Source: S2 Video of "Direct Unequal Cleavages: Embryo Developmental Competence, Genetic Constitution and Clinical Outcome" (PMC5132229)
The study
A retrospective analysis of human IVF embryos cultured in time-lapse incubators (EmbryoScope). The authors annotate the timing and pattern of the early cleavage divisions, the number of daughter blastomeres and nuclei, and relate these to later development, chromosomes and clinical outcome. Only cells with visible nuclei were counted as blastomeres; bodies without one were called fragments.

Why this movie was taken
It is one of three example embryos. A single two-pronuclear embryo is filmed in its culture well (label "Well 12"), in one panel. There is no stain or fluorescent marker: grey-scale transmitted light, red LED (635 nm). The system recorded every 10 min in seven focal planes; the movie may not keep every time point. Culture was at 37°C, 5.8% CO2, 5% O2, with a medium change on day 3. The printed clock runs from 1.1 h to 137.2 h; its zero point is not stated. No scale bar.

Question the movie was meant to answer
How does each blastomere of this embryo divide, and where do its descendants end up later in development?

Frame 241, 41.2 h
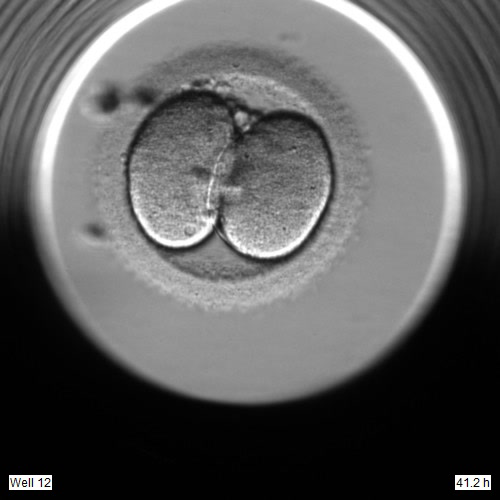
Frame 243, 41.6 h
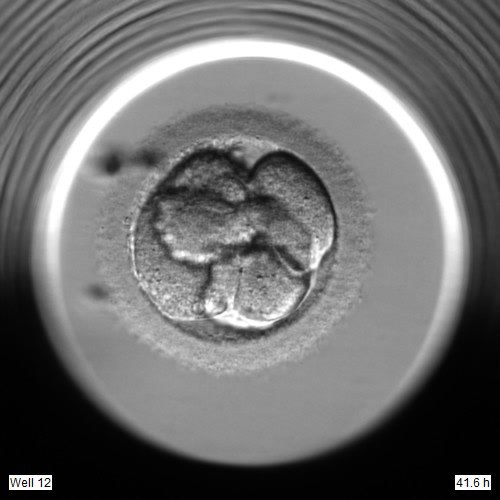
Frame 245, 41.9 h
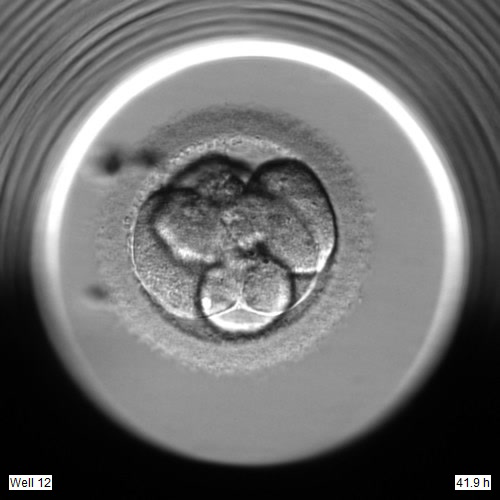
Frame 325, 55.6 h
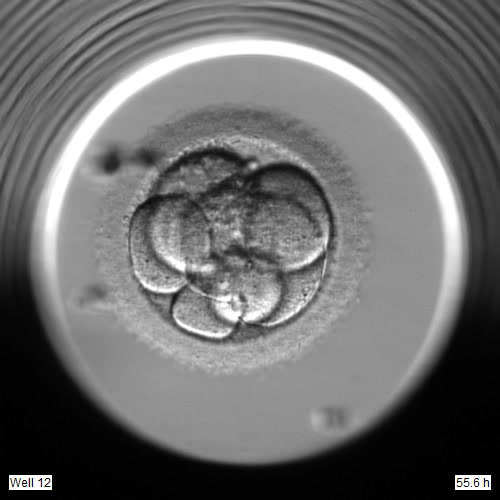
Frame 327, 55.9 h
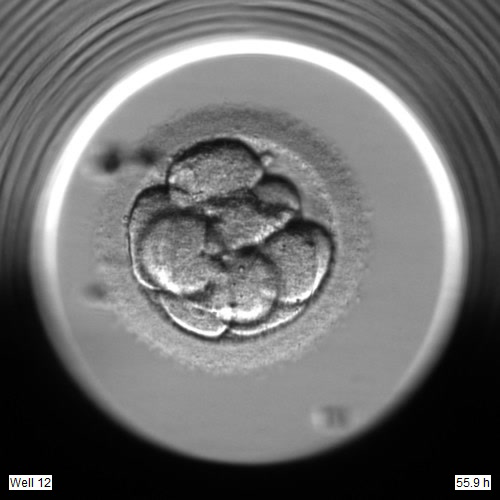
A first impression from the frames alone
Cortical ruffling is confined to the presumed tripolar products, so it may mark which parent misdivided. At 41.6 h a scalloped margin crosses the middle of the embryo, while the large outlines behind it are smooth. At 41.9 h the ruffled edges belong to nearer, smaller bodies, and by 43.3 h these have become the three smaller cells. The notes inferred the three-way parent from cell size alone. Ruffling limited to one parent's products would be independent evidence. Several competing furrows, or cortex left unstable by a multipolar spindle, could cause it (inference). If general, ruffling in transmitted light would flag a tripolar division before nuclei re-form.

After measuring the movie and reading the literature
Ruffled cell edges do not reliably mark three-way division
In this human embryo some edges of freshly divided cells are wavy for under an hour, but waviness also appeared in 2 of 5 ordinary two-way divisions and was at most weak in the one clear three-way division, so in these three movies it does not tell which cell split into three.

Two tests that the claim needs could not be run: tracing each ruffled edge to its parent in all seven planes at 10 min, and blind scoring of many divisions. What follows rests on three embryos, one plane and 20-min steps.

When this two-cell embryo divides, some near edges are briefly wavy. At frame 243 a scalloped margin crosses the embryo while the far outlines look smooth. Only the front-left cell could be scored: 0.53-0.66 px at 243-245 and 0.22 px by 253, against 0.17-0.25 px on the far outlines. The decline is uneven (0.37 px at 249), and a second fit is less clean: the far-left arc is 0.65 px, and the front-left edge is 0.44 px again at 277.

The step from 'wavy' to 'product of the three-way parent' is not supported. The well jumps 63 px between 241 and 243. Once aligned, the far outlines lie close to the two parents, the ruffled front-left cell lies over the left parent and the angular front-right cell over the right. The simplest reading, inferred because no frame shows the furrows closing, is that both parents split towards the viewer. The 'three smaller cells' are not established either.

The controls count against specificity. Ruffling appears in 2 of 5 two-way divisions: the first cleavages of this embryo (171: 0.50 px beside 0.12 px) and of S3 (143: 0.46 px). It is not clear in the one unambiguous three-way division: S1 is smooth-lobed at 173 and slightly bumpy at 175, although some S1 edges score 0.32-0.58 px with unstable or weaker traces.

Some evidence goes the other way. The three two-way second cleavages seen dividing (S3 213-219; S1 251 and 255) look smooth, so the ruffled controls are of another stage. S3's 6 o'clock cell, where the authors place the DUC cells, ruffles strongly at 295-297, but its products could not be counted. A stage-limited enrichment therefore remains possible, about 12%.

The best account, about 60%, is that newly cut surface can be irregular for tens of minutes and is seen here because it faces the viewer. The cause is untested. The paper reports the three-way division in the S2 caption, without the parent or the ruffling; Figs 1 and 3 are bar charts. Transient blebbing of early human embryos is already described, and tripolar mitosis is recognised by furrow number.

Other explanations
1. Ruffling marks three-way products (first reader), at least at second or third cleavage. For: S3's ruffled 6 o'clock cell at 295-297, where the authors place DUC cells; 0 of 3 two-way second cleavages ruffled; the front-left cell might belong to a near triplet. Against: 2 of 2 two-way first cleavages ruffled; S1's three-way zygote smooth-lobed at 173 (right lobe 0.15 px; cell C at 175 0.16 px); front-left lies over a different parent from front-right. S1 values that soften this: cell A at 175 0.58 px, left lobe at 173 0.32 px and cell B at 175 0.43 px with unstable traces (0.28-0.69, 0.11-0.45). About 20%.
2. Focus/overlap only. For: one plane. Against: the same edge smooths by 253 with similar overlap. About 12%.
3. Handling shock: the well moved 63 px between 241 and 243. Against: frame 171 is ruffled without such a jump; a large image change at 151 was followed by smooth frames 159-167, though that cell was not dividing. About 8%.

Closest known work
Nearest opened: PMC11092204 (opened at search terms), a review describing Van Blerkom's time-lapse/TEM finding of dynamic 'bleb-elaborations' of the membrane and transient pseudo-fragmentation. Same: transient surface irregularity in early human embryos. Left as new: only that in one embryo it sits on near edges just after second cleavage.
PMC5132229 (source, opened): same movie, three-way division reported, ruffling not mentioned in the passages found.
PMC5575028 (opened at search terms): tripolar mitosis recognised by three furrows; no ruffling passage.
PMC13218983 and PMC9355433 (opened at search terms): direct cleavage defined by number and timing; no ruffling passage.
PMC11989818 (search result only, not opened): 'ruffling' of the second polar body.
Ruffling/pseudofurrows at abnormal first cytokinesis is recalled from memory; no open paper was found to check it.

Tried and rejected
Sizes as proof of the three-way parent: depth unknown. A check traces for S3 141 and 147 and S1's bottom lobe jumped edges and were not used (2.52, 2.21, 1.19 px). A check traces dropped as bad: front-right 245 (0.80), bottom-right 245 (0.92), S1 bottom lobe (0.70). Front-right 243 (0.40, range 0.27-0.65) and bottom-left 245 (0.43, range 0.38-1.39) are too unstable to use. Frame 327 looks scalloped (0.49 px) but its parent is uncertain. Counting the products of S3's 6 o'clock cell failed because cells overlap.

